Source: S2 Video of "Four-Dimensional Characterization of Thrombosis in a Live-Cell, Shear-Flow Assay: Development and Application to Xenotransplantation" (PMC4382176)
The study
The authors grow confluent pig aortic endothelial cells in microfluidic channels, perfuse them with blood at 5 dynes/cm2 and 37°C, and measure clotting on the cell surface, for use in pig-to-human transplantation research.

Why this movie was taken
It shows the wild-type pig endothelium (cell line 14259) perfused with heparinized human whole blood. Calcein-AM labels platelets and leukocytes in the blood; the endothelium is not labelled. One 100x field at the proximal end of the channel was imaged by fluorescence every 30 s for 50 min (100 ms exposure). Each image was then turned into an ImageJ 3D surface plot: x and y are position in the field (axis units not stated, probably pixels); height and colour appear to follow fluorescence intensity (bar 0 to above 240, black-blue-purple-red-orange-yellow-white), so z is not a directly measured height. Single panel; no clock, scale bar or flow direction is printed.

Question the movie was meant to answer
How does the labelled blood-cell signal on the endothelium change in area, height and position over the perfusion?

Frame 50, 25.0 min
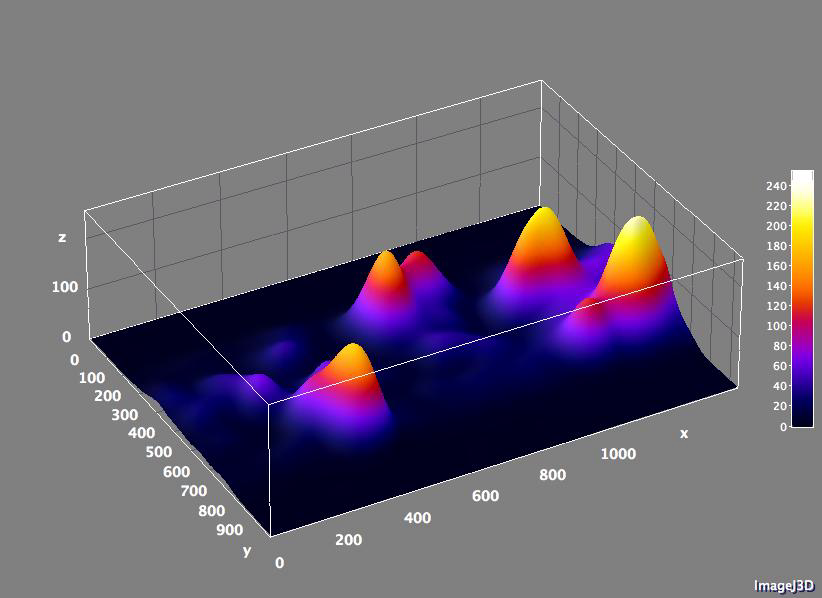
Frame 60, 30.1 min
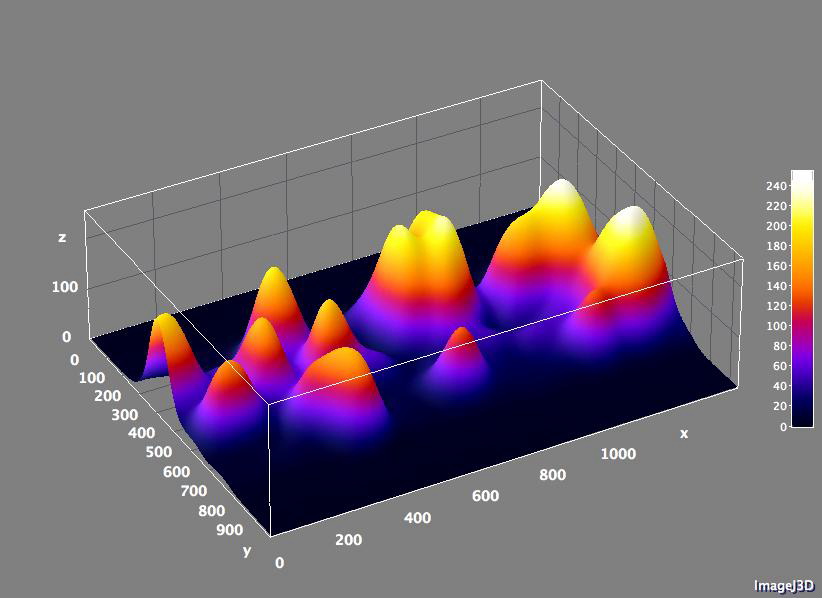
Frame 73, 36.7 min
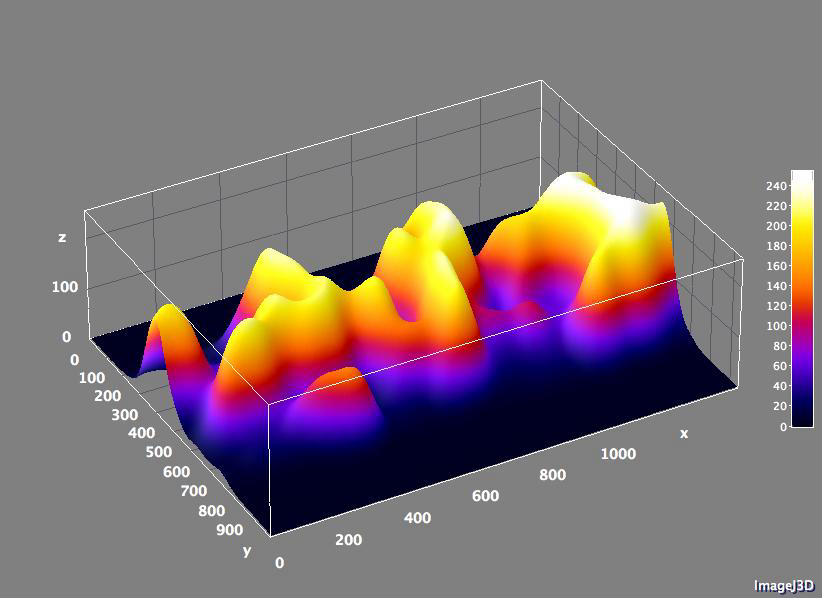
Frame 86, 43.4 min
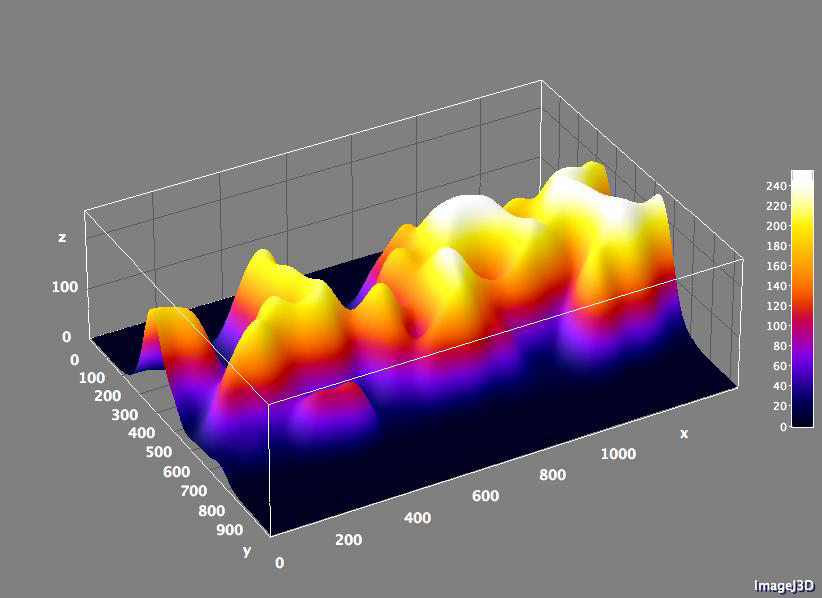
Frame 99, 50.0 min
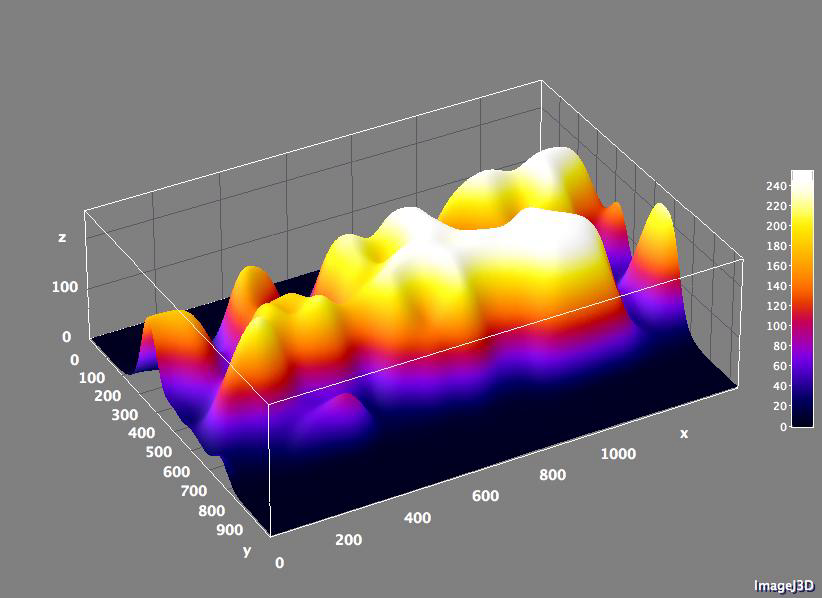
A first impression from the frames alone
A large thrombus-like mass slides bodily along the endothelium and then stops. Frames show the saturated high-x body shifting toward low x from about 44 to 48 min, fastest at 45 to 47 min, while a deep valley opens behind it. Earlier measurement put the shift at about 7% of the field length, with front and rear edges moving together and lobes keeping their shape. Platelet contraction would bring the edges together, so this looks like failure of wall anchors under a mass whose internal bonds hold. Drag is known to rise as a deposit blocks more of a channel. Whether drag grew, anchors weakened or endothelial cells peeled off with the mass is inference. It matters because area and height measures would miss a near-embolic event.

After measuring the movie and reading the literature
A clot mass slides downstream and then stops
In one recording, part of a large platelet clot slipped and tore about 70 micrometres along the vessel-cell surface in about five minutes and then stopped, while the channel walls stayed put; what made it slip was not measured.

The movie is a rendering of S1 Video, the flat recording. This allowed the test the first reader asked for: do landmarks move, or does material only appear in front and vanish behind?

They move, in this one event. Of seven landmarks tracked in the right part of the field, three moved 95 px or more to low x, a fourth moved 66 px before it was lost, and three moved only 16-48 px. The best-tracked one, the lower lobe, moved 95 px (about 68 micrometres), mostly between frames 88 and 97, peaking near 23 micrometres per minute, then stopped. Walls did not move. Bright area rose throughout.

The motion is not rigid. The upper lobe spread to the top wall, mid-field material yielded later, and the front gained 38 px more than the rear. 'Slip with tearing' replaces 'slides bodily'.

What failed is untested, because the endothelium is unlabelled. Specks in the vacated strip are fixed once exposed, and the never-covered surface stays. But those specks do not match the ones present before coverage (0.00-0.04), and strip contrast fell from above the neighbour's to slightly below it. In S3, one vacated footprint did not match at all; the other matched in two of six frame pairs. Failure above a retained platelet layer is therefore only modestly favoured over loss of that layer or of the cells beneath.

Deposits are displaced in two of two independent perfusions, but differently. In S3 several masses are displaced within 30 s; one lodges near x = 100 px and keeps creeping, another travels along the top and is gone by frame 88. Slow slip with arrest is seen in one of two. S3 suggests that low x is downstream and that a hydraulic event or impact can displace deposits.

Rising drag is also untested. Width covered rose from 0.77 to 0.94 during the event, yet stood at 0.93 at the end with the lower lobe stopped. Contraction moves aggregate networks at 4-8 micrometres per minute, upstream in that study; here the motion is faster at peak and toward inferred downstream.

The paper does not describe or plot the event; it mentions only streaks presumed to be embolization. Fig 3, S1 Fig and S1-S3 Tables were not opened. Thrombus detachment under flow is known. What remains new is one tracked slip, tear and arrest on living endothelium. Unsaturated imaging with labelled endothelium and recorded flow would decide the cause.

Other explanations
1. Upstream loss with downstream growth, no transport (about 5%): against it, the lower lobe keeps its texture while moving and bright area rises. For a part of it: the front gained 38 px more than the rear, so growth or spreading adds to the slip.
2. Drift or rendering artefact (under 2%): walls and low-x deposits stay and the motion is in the flat recording. The anomalous bottom-strip values are local.
3. Contraction pulling the mass toward the mid-field group (about 13% as main driver): PMC7596481 measured 4-8 um/min, with networks drawn upstream. Here motion is toward inferred downstream and peaks near 23 um/min. Contraction was not tested, and strands join the groups.
4. A pushing embolus or pressure change (about 35% as trigger, can coexist): several S3 masses were displaced within one 30 s interval. In S1 new bright material at the high-x edge appears only from frame 92, after the slip began. No pressure record.
5. Endothelial cells peeling with the mass (about 20%): the never-covered surface stays, but the failed pre/post speck match leaves this open.

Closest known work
Nearest opened: PMC3880267 (keyword passages). Thrombus detachment in a stenotic microfluidic device, scored as flow resuming after occlusion and observed by microscopy. Same: late mechanical failure of thrombi under flow. Different: high shear, no living endothelium, detachment rather than tracked slip and arrest.
PMC7596481 (keyword passages): aggregate networks shrink and move upstream at 4-8 um/min. Same: bodily movement at micrometres per minute. Different: direction and cause.
PMC11349534 (keyword passages): tensile detachment of static clots from device materials.
Abstracts only: PMC8745592, PMC4963439.
Left as new: one tracked slip with tearing and arrest of a platelet-rich deposit on living endothelium. Seven title/abstract searches are a weak test of absence.

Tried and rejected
Drift: rejected. Rigid sliding: rejected. Whole-field block matching was noisy in saturated regions and at moving edges. Pre/post speck matching was negative in S1, though the low-x control also lost its match, and mixed in S3.

